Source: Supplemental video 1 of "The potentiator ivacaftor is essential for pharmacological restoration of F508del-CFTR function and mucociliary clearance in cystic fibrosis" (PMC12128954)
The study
The authors grow nasal epithelial cells from CF patients homozygous for F508del-CFTR at air-liquid interface and compare vehicle, elexacaftor/tezacaftor (ET) and ET plus ivacaftor (ETI) for effects on chloride transport, mucus properties and mucus transport.

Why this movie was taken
It is a fluorescence recovery after photobleaching (FRAP) recording of the mucus layer on a culture labelled DMSO, the vehicle control. Cultures were grown inverted on the filter in PneumaCult medium, treated for 3 days and left unwashed so that mucus accumulated. Green is FITC-conjugated 2 MDa dextran added to the apical side to label mucus. Cinnamaldehyde was given 30 min before imaging to inhibit coordinated ciliary movement and transport. Single panel, confocal; 5 frames before and 120 after a 30 s bleach of a preselected circular region. The stated interval is 1.29 s per frame (it is not fully clear that this also applies after the bleach). No clock is printed. Scale bar 100 µm.

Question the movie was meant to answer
How does the fluorescence in the bleached region behave over time in mucus on a vehicle-treated culture?

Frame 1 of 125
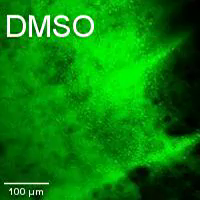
The culture is a nasal epithelium from a CF patient, whose secretory cells release gel-forming mucins (mainly MUC5B and MUC5AC, from other work) onto a surface swept by ciliated cells. Normally CFTR passes chloride and bicarbonate to the apical side, water follows, and the mucins swell into a loose gel that cilia can move. F508del-CFTR misfolds and little reaches the membrane, so with vehicle alone the mucus is expected to stay concentrated, its mucin mesh tight. The 2 MDa FITC-dextran is probably tens of nanometres across, large enough for that mesh to hinder it. Bleaching a circle will test how readily unbleached dextran moves in from the surroundings. Cinnamaldehyde suppresses coordinated ciliary transport, so that refilling should reflect diffusion more than carriage by cilia.

Before the bleach, the unwashed mucus forms an uneven layer: dextran is concentrated in a broad mass that tapers into strands, with fine puncta scattered through it, beside regions holding almost none. The tapered strands suggest cohesive mucus drawn out by earlier transport, though a single frame cannot show that. The dextran-poor regions could be thin or absent mucus, gel that excludes the probe, or mucus outside the focal plane. The cells themselves are unlabelled, so neither ciliary arrest nor hydration can be judged directly here.

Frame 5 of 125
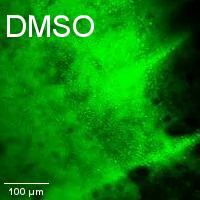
The mucus layer holds still over the roughly 5 s of pre-bleach recording. The dense mass, its tapered strands and the dextran-poor gaps keep their shapes and positions, so no net transport is visible. In other work, well-hydrated airway cultures can carry mucus at tens of micrometres per second, which would have displaced these features by much of the scale bar or more. The stillness therefore fits suppressed ciliary transport, but concentrated CF mucus stuck to the epithelium could look the same, and nothing here separates the two. The fine puncta shimmer between frames without drifting; this could be residual uncoordinated ciliary beating, but it is no larger than noise.

Dextran brightness is also steady, so imaging itself bleaches little and the baseline is sound. A still gel does not mean still dextran: molecules could be exchanging through the mesh unseen, and only the bleach can reveal that.

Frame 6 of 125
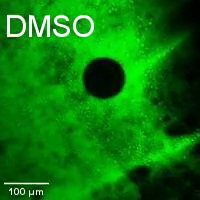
The bleach has destroyed FITC fluorescence in a disc about 90 µm wide within the dense mucus. The mucins and the dextran are presumably still there, so this is a patch of silenced label rather than a hole in the gel. About 4% of the starting signal remains, which gives recovery a clear starting point.

The 30 s bleach was already a test of movement. Free 2 MDa FITC-dextran diffuses at about 20 µm²/s in saline (PMC6391837), so it would have spread some 35 µm in that time, blurring the edge and dimming a wide halo. Instead the signal climbs from mostly dark to mostly bright over about 10 µm, optical blur included, and the mucus just outside loses only a few per cent, so the gel is probably hindering the probe strongly, through a tight mesh or binding to mucins.

The disc is round and unsmeared, and the strands and gaps stay within about 2 µm of their places, extending the evidence against bulk transport across the bleach. The neighbouring strands dim by no more than 1-2%, so the bleach drew almost no dextran out of them.

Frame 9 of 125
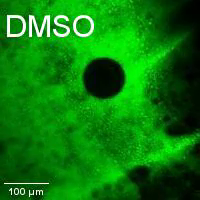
Almost no unbleached dextran has entered the bleached mucus in these first 4 s or so, if the stated interval holds after the bleach. The disc stays near zero, gaining well under 1% of its lost signal, and its edge neither softens nor moves inward. At the free rate, dextran would have spread roughly another 13 µm, enough to blur the rim visibly. This early window is when a freely mobile fraction should show itself, so most of the probe here is probably slowed or held by the mucus, although a small slow exchange could still be too faint to see.

The disc stays evenly dark from centre to near its rim, with no quick uniform rebound, so most of the FITC appears truly bleached rather than briefly switched off. Nor does labelled fluid rush in from above or below the focal plane. The disc, strands and gaps stay in register, so the gel is still not being transported; the shimmering puncta again show no consistent drift.

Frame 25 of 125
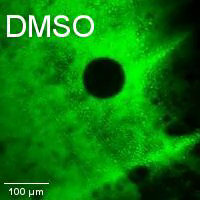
The mucus is still holding nearly all its dextran in place about 25 s after the bleach, if the stated interval applies, but the first trace of recovery has appeared. The centre of the bleached disc has regained about 2% of its lost signal, a small rise that exceeds the noise while the surrounding mucus and the dextran-free gaps stay level. It is no weaker at the centre than further out. Lateral diffusion at the pace the rim allows could not have reached the centre so soon, so this signal probably comes from dextran exchanging from above or below, from a small faster pool, or from FITC leaving a dark state.

The rim itself has broadened by only a few tenths of a micrometre and the disc keeps its diameter, whereas free dextran would have spread about 30 µm, two-thirds of the disc's radius. Most of the probe is therefore probably slowed by at least a hundredfold. Tight mesh, entanglement and mucin binding all remain possible causes; light-induced crosslinking during the bleach could also hinder entry, but nothing here tests that. The disc stays round and in register with the strands and gaps, so neither flow nor shear is mixing the layer.

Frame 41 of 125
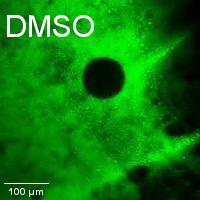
Dextran is re-entering the focal plane of the bleached patch very slowly: about 45 s after the bleach, if the stated interval applies, the centre of the disc has regained close to 3% of its lost signal, if the rise is unbleached probe rather than FITC reviving. The rise has been gradual, with no fast phase, while the surrounding mucus has not brightened. The rest of the probe stays put. The disc keeps its diameter and steep rim, although free dextran would by now have spread some 40 µm, nearly the disc's radius, so most molecules are probably slowed by hundreds of times or bound.

The signal is starting to climb slightly more just inside the rim than at the centre, which is what slow lateral entry would give on top of the even rise. The fine puncta below the disc keep shimmering in place. If residual ciliary beating causes this, it is too local or too weak to stir labelled dextran quickly into the bleached gel. The strands and gaps hold their positions to within about a micrometre, so the gel shows no net transport.

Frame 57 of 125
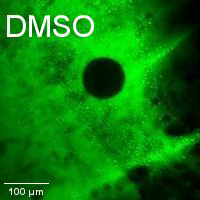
The bleached mucus continues its slow recovery: about 65 s after the bleach (if the stated interval holds) the centre of the disc has regained some 4% of its lost signal. The surrounding mucus and the dextran-free gaps keep the same brightness, so the rise belongs to the disc and is not a change in imaging. It could be unbleached probe entering from the sides or from above and below, or some FITC returning from a dark state.

Most of the dextran still has not moved. The disc keeps its half-brightness width, and its rim has broadened by only about half a micrometre since the bleach, while free dextran would by now have spread some 50 µm, past the disc's centre. A minority of mobile probe moving through mucus that holds the majority would fit both facts. The rim alone cannot distinguish very slow diffusion from true binding, because spread grows only with the square root of time. The strands, gaps and disc have together crept by about a micrometre, which is no more than stage drift could give, so the gel still shows no net transport.

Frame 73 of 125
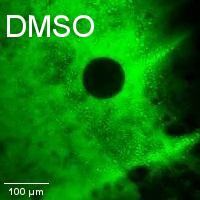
The vehicle-treated mucus is still recovering at about the same slow pace, with roughly 5% of the lost signal regained at the centre of the disc about 85 s after the bleach (if the stated interval holds). The steadiness of the rise makes a slow continuing process, such as hindered exchange of dextran, more likely than a single early leak. Even so, the great majority of the probe is held: the disc is still dark, with the same half-brightness width and a steep rim, although free dextran would have spread nearly 60 µm and largely refilled it.

The bleached disc borders both dextran-rich and dextran-poorer mucus, yet the faint signal inside is similar on every side and no part of the rim advances ahead of the others. Hindrance therefore seems general around this patch, with no obvious looser channel letting probe in. The strands and gaps again hold their positions relative to the disc. Attributing this low mobility to defective CFTR would need the ET and ETI cultures, because accumulated, unwashed mucus might restrict this large probe anyway.

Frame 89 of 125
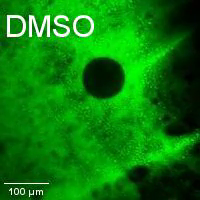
Dextran in the vehicle-treated mucus remains almost immobile about 105 s after the bleach, if the stated interval applies, while the disc's faint recovery creeps on to about 6% of the lost signal at its centre. The zone just inside the rim has gained a little more than the centre, so some probe is probably entering sideways as well as whatever produces the even rise. The rim's own broadening is still only about half a micrometre, and free dextran would by now have spread some 65 µm, more than the disc's radius. Entrapment of most of the probe in a concentrated mucin mesh remains the likeliest explanation, with binding still possible.

Most puncta below the disc keep their individual places while flickering in brightness, rather than moving through the patch. That would fit cilia or other fixed surface structures touching anchored mucus, perhaps with some local beating, though noise and compression on fine texture could look similar. Either way, the gel is not carried along: the strands, dark gaps and disc shift together by under a micrometre in this interval, and no labelled mucus is stirred into the disc.

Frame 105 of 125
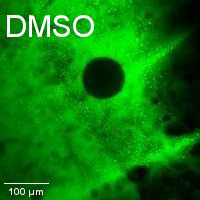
The vehicle-treated mucus still holds most of its dextran about 125 s after the bleach, if the stated interval applies. The disc keeps its half-brightness width and steep rim, although free dextran would by now have spread about 70 µm, well beyond the disc's radius. Its centre has nevertheless regained about 7% of the lost signal, still rising slowly. The probe in this patch therefore looks mostly trapped or bound, with a small part that can exchange, unless the rise is FITC reviving in place.

In patches below and beside the disc, the puncta at times line up as short, parallel dashes that change between frames while the patches stay put. A laser scanning line by line can turn a rapid, regular oscillation into such stripes, so this is a hint of residual ciliary beating rather than random noise alone, though compression could add similar texture. If cilia are beating there, cinnamaldehyde has probably left local motion without effective transport: the strands and gaps hold their places relative to the disc, and no labelled mucus is swept into it.

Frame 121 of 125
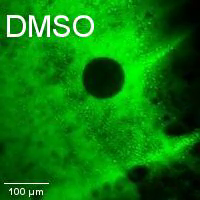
The vehicle-treated mucus shows only a weak, slow recovery almost 150 s after the bleach, if the stated interval applies: the centre of the disc has regained about 8% of its lost signal. The disc is plainly still dark and its half-brightness width is unchanged, although free dextran would have spread more than 75 µm. Small dextran-poor spots in the mucus away from the disc also persist without filling in, so unbleached areas show no sign of mixing. That makes light-induced crosslinking less necessary as an explanation, though the spots could also be places that exclude the probe.

The puncta keep flickering at fixed sites, so any residual ciliary beating is still not transporting the gel. Since the bleach, the disc and the mucus around it have crept the same way by about 2 µm, which stage drift could explain. The mucus beside the disc stays below display saturation almost everywhere, so a wide halo of lost label would have been seen. Overall, most of the probe is probably trapped or bound in accumulated mucus; the part played by defective CFTR needs the drug-treated cultures.

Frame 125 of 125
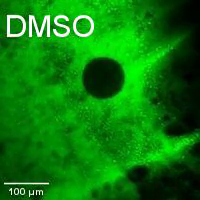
The vehicle-treated mucus did not visibly change in these last 5 s. The recording ends about 155 s after the bleach, if the stated interval applies, with the bleached disc still dark and sharply bounded, and with neighbouring strands and dextran-poor spots in their places. Fluorescence at the centre of the bleached region has recovered by about 8% of what was lost: a real rise, but small and slow.

At that average pace, refilling the disc would take at least half an hour, and the rim's slight broadening implies hours for lateral diffusion of the majority. The movie cannot separate very slow diffusion from permanent trapping or binding, nor say whether the small recovery is a mobile minority, exchange from above and below, or FITC reviving. The result also applies to a very large polymer: water, ions and small molecules could still pass freely through the same mesh. Such restriction fits the concentrated mucus expected when F508del-CFTR is uncorrected, but one patch on one culture cannot establish that cause.

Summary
The CF nasal epithelium carries accumulated mucus, probably concentrated because F508del-CFTR supplies too little anion and fluid secretion. From other work, tighter polymer meshes hinder large probes such as 2 MDa dextran. Before the bleach (frames 1-5, about 5 s), the mucus lay as a dextran-rich mass with tapered strands and dextran-poor gaps, and showed no visible transport. The 30 s bleach silenced FITC in a disc about 90 µm wide. Over the next 155 s (if 1.29 s per frame holds), the centre of the disc regained only about 8% of its lost signal, in a slow, steady rise, while the surroundings and dextran-free gaps stayed level. The rim stayed steep, its spread growing only from about 4.0 to 4.5 µm, and the disc kept its half-brightness width.

Free 2 MDa dextran diffuses at about 20 µm²/s in saline (PMC6391837) and would have refilled much of the disc. The rim implies that most of the probe here is slowed by hundreds of times or bound. The disc and the surrounding mucus crept together by about 2 µm, so bulk transport is nearly absent.

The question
Fluorescence in the bleached region recovers very little: about 2% of the loss by frame 25, 4% by frame 57, 6% by frame 89 and 8% by frame 125. The companion recordings show that larger recovery can be detected with this probe: over the same number of frames the centre regains about 36% in the ET culture and about 79% in the ETI culture, the last two being approximate because their pre-bleach mucus is near display saturation. This order fits mucus loosened by restored CFTR function, and in F508del bronchial cultures ETI has been reported to lower mucin concentration (PMC9499620). But these are single patches on single cultures, so the movies alone do not prove the cause. CF genotype need not abolish mobility in every setting: with a smaller 70 kDa dextran, untreated CF bronchial cultures recovered quickly, and cytokine-treated ones hardly at all (PMC9746827). Very slow diffusion still looks like permanent trapping, and the post-bleach interval is uncertain.

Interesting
1. Puncta flicker at fixed sites, at times as short parallel dashes, and most keep their places throughout. Cilia may still beat locally beneath mucus they cannot move, although noise and compression could mimic this. Confidence is low to moderate. High-speed imaging with labelled cilia, before and after cinnamaldehyde, would test it.

2. The disc's recovery has two parts: an early, nearly even rise that includes the centre, and a slightly larger later gain just inside the rim. The even part is too quick for the sideways diffusion the rim allows, so dextran may enter from above or below, a minority may move faster than the rest, or some FITC may revive. Confidence is high that the rise is real, low on its source. Z-stacks, raw intensity profiles and a bleach in fixed, immobile gel would separate these.

3. The whole mucus field creeps about 2 µm in the same direction as the disc, with regional differences of only about a micrometre. Stage drift is the simplest explanation; slow relaxation of mucus under tension, which the tapered strands might suggest, is not needed. Confidence that the gel itself relaxes is low. Beads on the filter as a fixed reference, or cutting a strand by laser and watching for recoil, would test it.

